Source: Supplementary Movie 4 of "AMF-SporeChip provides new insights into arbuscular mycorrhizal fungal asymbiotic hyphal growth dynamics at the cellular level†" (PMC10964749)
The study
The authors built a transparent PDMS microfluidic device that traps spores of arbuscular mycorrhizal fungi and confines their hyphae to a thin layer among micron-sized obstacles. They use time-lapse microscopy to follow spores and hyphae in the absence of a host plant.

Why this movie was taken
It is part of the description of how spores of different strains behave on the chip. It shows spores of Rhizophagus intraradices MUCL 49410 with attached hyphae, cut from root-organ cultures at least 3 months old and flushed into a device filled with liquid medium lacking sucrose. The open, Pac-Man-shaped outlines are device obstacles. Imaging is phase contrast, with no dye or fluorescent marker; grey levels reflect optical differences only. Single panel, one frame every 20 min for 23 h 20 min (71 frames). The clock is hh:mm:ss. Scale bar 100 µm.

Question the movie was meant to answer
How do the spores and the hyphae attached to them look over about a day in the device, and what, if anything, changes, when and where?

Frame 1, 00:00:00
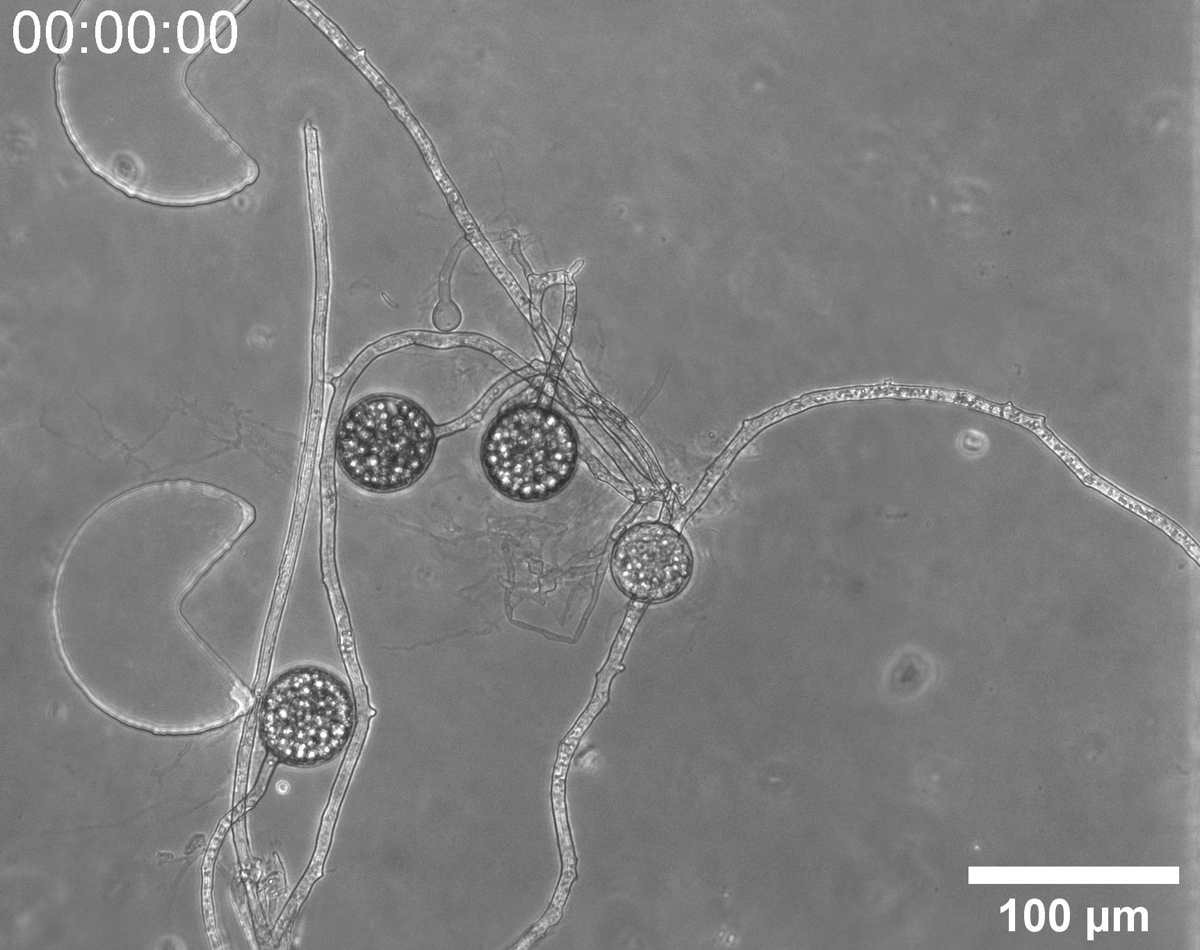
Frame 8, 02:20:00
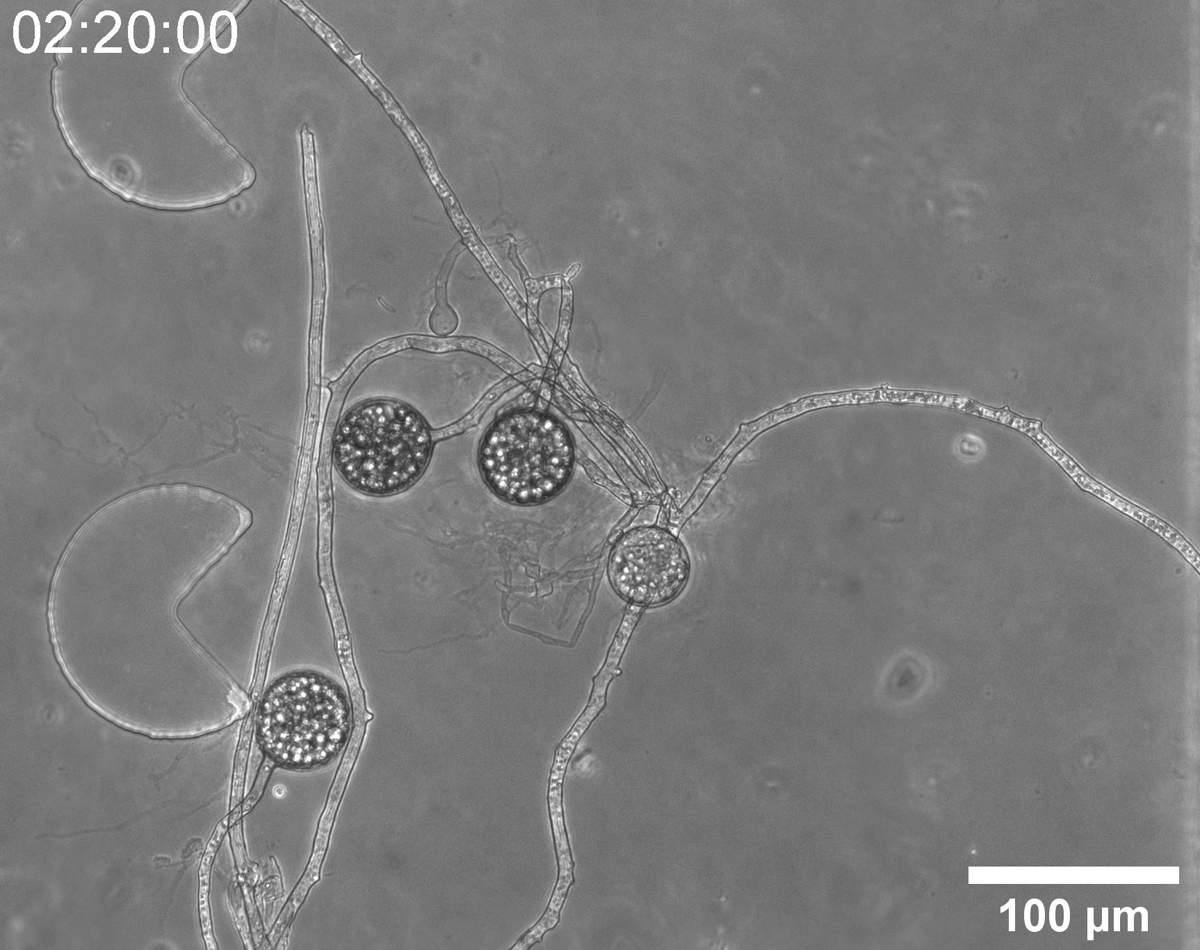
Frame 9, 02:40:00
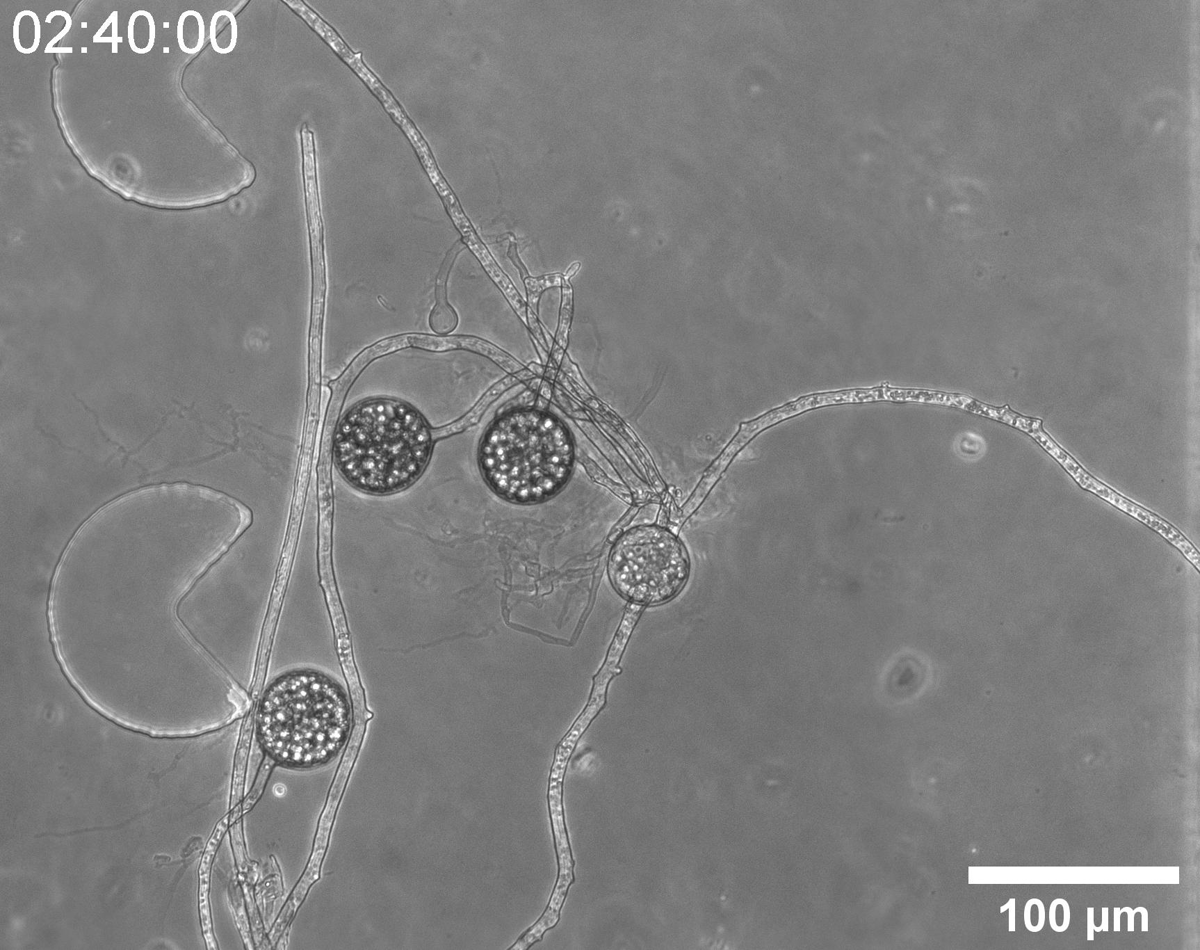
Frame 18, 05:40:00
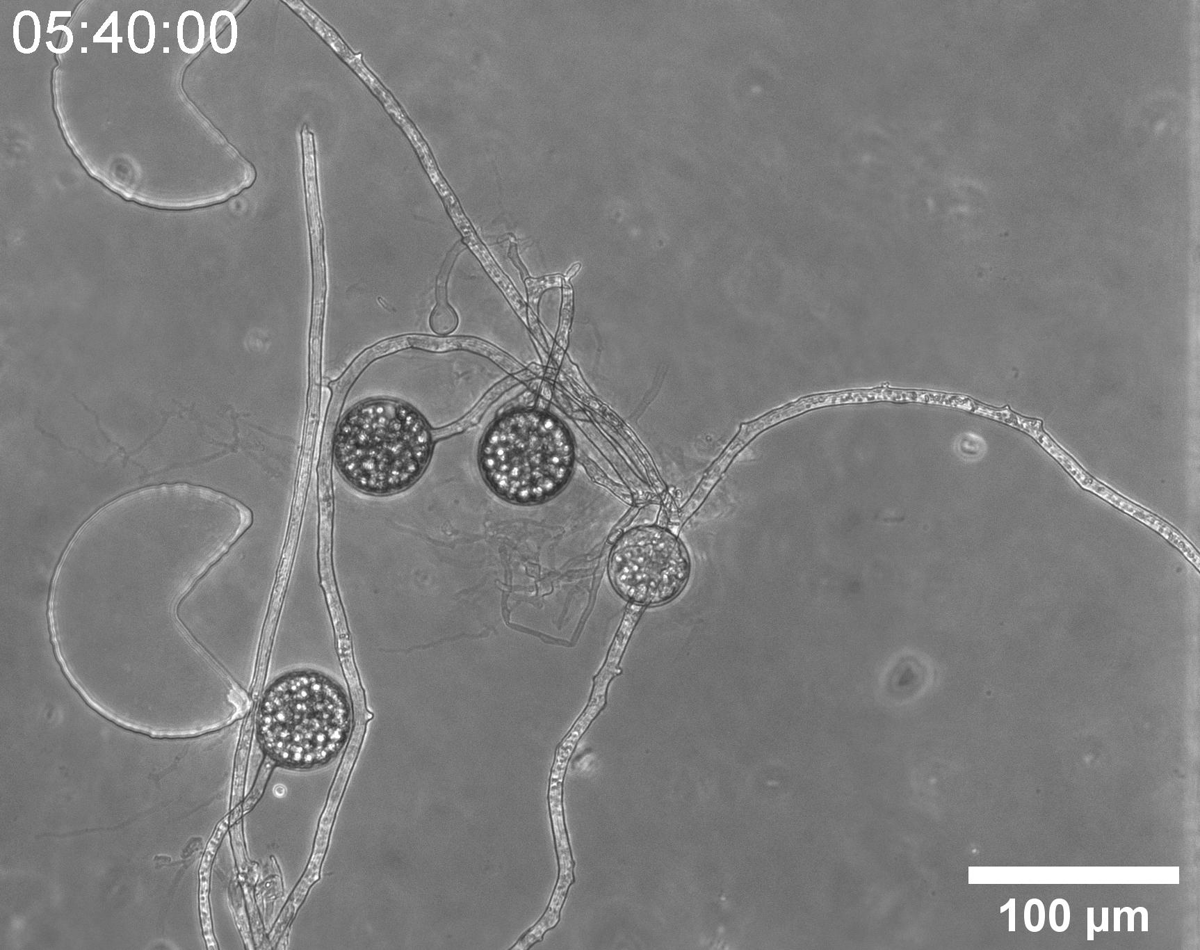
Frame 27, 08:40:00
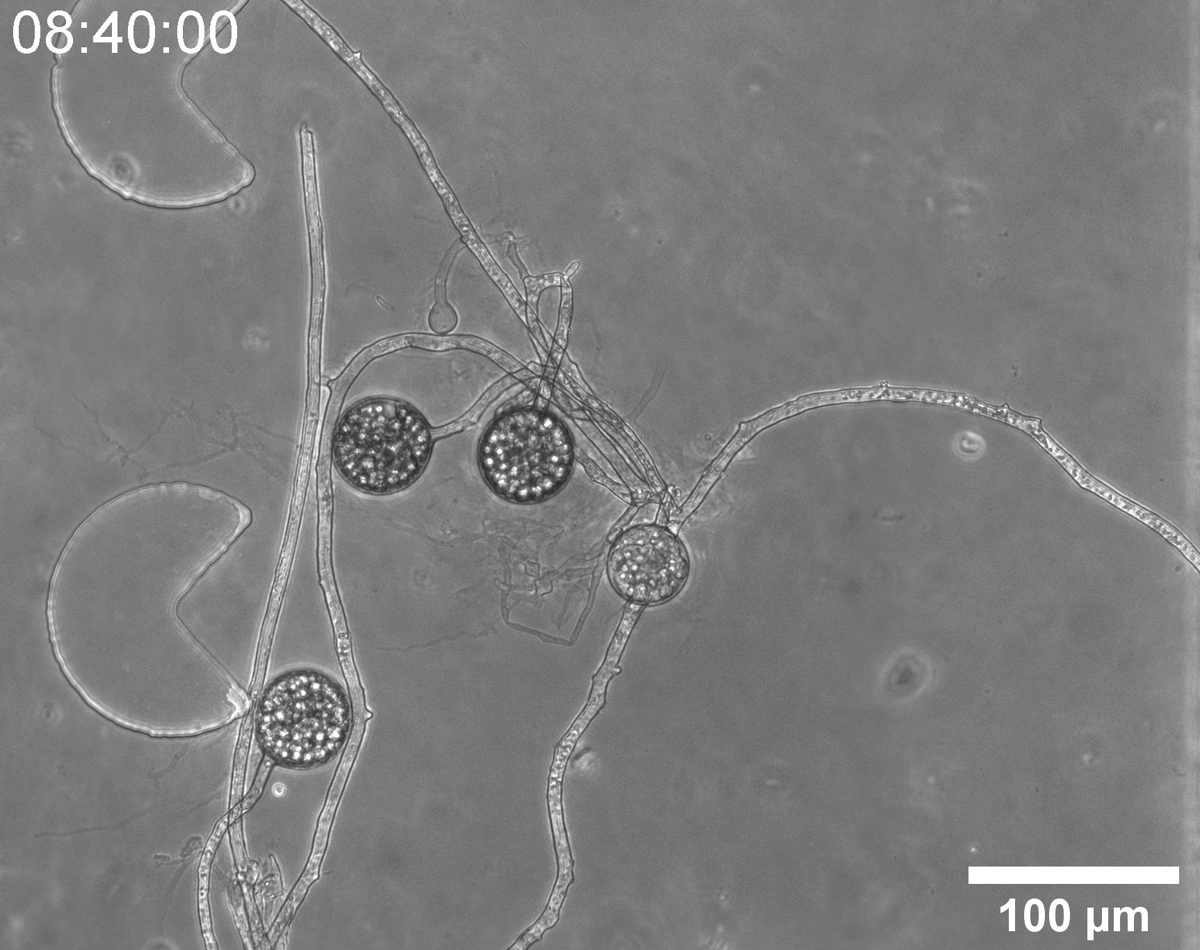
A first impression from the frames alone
Slow flow accelerates for hours before the spore fails, and its volume roughly matches the growing pale compartment. Seen and recorded in the notes: granules creep outward at about 3, then 5, then 5–7 µm/h, and flow surges from about 12:00 before the collapse. A pale cap in the first spore widens to about 5 µm, then 10 µm. Inference: 60 µm of plug movement in a tube 7 µm wide displaces about 2300 µm³. A spherical cap 5 µm deep in a 45 µm spore is about 1600 µm³, so the two are of the same order. The spore may be leaking into the hypha for half a day while watery fluid or a vacuole replaces the loss, which would make the creep an early warning of failure. The projected width may not equal cap depth, so this is only a consistency check.

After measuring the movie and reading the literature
Fungal spore drips for hours before emptying
In one of three fungal spores that emptied themselves, material had been creeping out along the attached hypha at a few micrometres per hour for about eleven hours, but the small clear patch seen inside that spore was far too small to account for what left.

What is untested comes first. One movie without dye or depth cannot show what drives the flow, whether the spore changes height, or whether creep predicts collapse. Strong creep was seen with 1 of 3 collapsing spores.

The first reader saw granules creeping away from a spore hours before it emptied, and suggested that a pale compartment inside grew by the same volume. The creep is real; the volume match is not.

I registered the movie and made kymographs along the arching hypha, the stalk of spore 1 and neighbouring hyphae. In the arch, granules move away from spore 1 from the first frame. Speed rises from 2 to about 5 µm/h in three hours, then fluctuates between about 3 and 9.5 µm/h with no trend until frame 33. It jumps at 11:00-11:20. Bright droplets run through the stalk at frames 38-41, and motion stops as the inside of the spore breaks down. Three arch segments agree (r = 0.90-0.97), as expected of flow in a tube. A control hypha stays within 0.04 µm/h of zero, so drift is excluded.

Some 60 µm of movement in a 6.5 µm tube is about 1,900 µm³. The patch covers 9, later 14 µm² and would need to be 140 µm deep; even a generous outline needs about 64 µm, in a 48 µm spore. It does not grow in the first 17 frames while about 790 µm³ passes, and widens clearly only with the surge. In-plane diameter stays at 48.06 µm, where an unreplaced loss would take off 0.54 µm. Replacement by water is the simplest inference. A change in height or hidden vacuoles remain possible. Two results do not favour my reading: the spore's interior is calmer in the later creep, and late flow in its own stalk could not be measured. A sink beyond the frame is therefore a live rival.

As an early warning the evidence is weak. Spore 2's hypha moved only 0-0.35 µm/h before failure, and spore 3's stalk gave no signal. A left hypha crept 1-1.8 µm/h in the first 100 min with no collapse for 18 h. In Movie 2, contents move out at about 8-10 µm/h from spores of another strain that germinate.

The paper reports collapse and a sudden "final load", but no slow phase in the passages read. The other flow paper I opened concerns far faster streaming in living networks. This is a modest prelude, seen in one spore, to a reported event.

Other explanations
1) Spore 1 is squeezed by the PDMS roof and loses height (0.2). For: obstacle zone nominally 10 µm high, spore 48 µm wide, elastic roof. Against: in-plane diameter does not change; speed rises after the start instead of relaxing.
2) Flow is pulled from beyond the right edge, by a sink or an open end (0.2). For: far end out of view, hyphae cut at loading, spore interior calm during later creep. Against: stop coincides with spore 1's collapse, though a sink would lose its supply then too.
3) The pale compartment, or others hidden out of focus, pushes contents out (0.08). For: it does grow overall. Against: 37 µm³ seen against about 1,900 µm³, and r = 0.19 per frame. Hidden vacuoles are not excluded.
4) Stage drift or focus (0.02). Against: static control hypha -0.04 to 0.00 µm/h.
5) Mixed or other, such as a common outside driver (0.05). For: small rises in the upper hypha at frames 13-19 and 25-31 fall near fast spells in the arch; not tested.

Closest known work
Nearest, opened: PMC10964749 (source). Same movie and event; also reports directed discharge before germination (Movie 2). Left as new: the hours of slow flow before the surge in one spore, its speed and its mismatch with the visible patch.
PMC11882455 (Nature 2025, opened at passages): kymographs of cytoplasmic flow in Rhizophagus networks; bidirectional, incompressible, transient speeds up to 20 µm/s, rare bursts of 50-120 µm/s. Same: granule kymographs and bulk flow in open hyphae. Differs: living symbiotic networks, speeds thousands of times faster, no spore failure in the passages read.
PMC8027207 (not opened, search opening only): nutrient transport in AM networks.
Eight searches returned no paper on creep before spore collapse; they cover titles and abstracts of open papers only.

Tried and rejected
Drift as cause. Steady acceleration. Patch as source of the volume. Apparent 1.6 µm shrinkage of spore 1 at collapse: radial profiles show contents inside the wall changing, so that edge fit is not trusted. Apparent widening of the hypha after the surge: an extra inner line appears within unchanged outer walls. Stalk 1 speeds after frame 6: noisy, not used. Shared pulses in the upper hypha: suggestive, not tested. Movie 1 stalk: no usable signal, so not counted as absence.

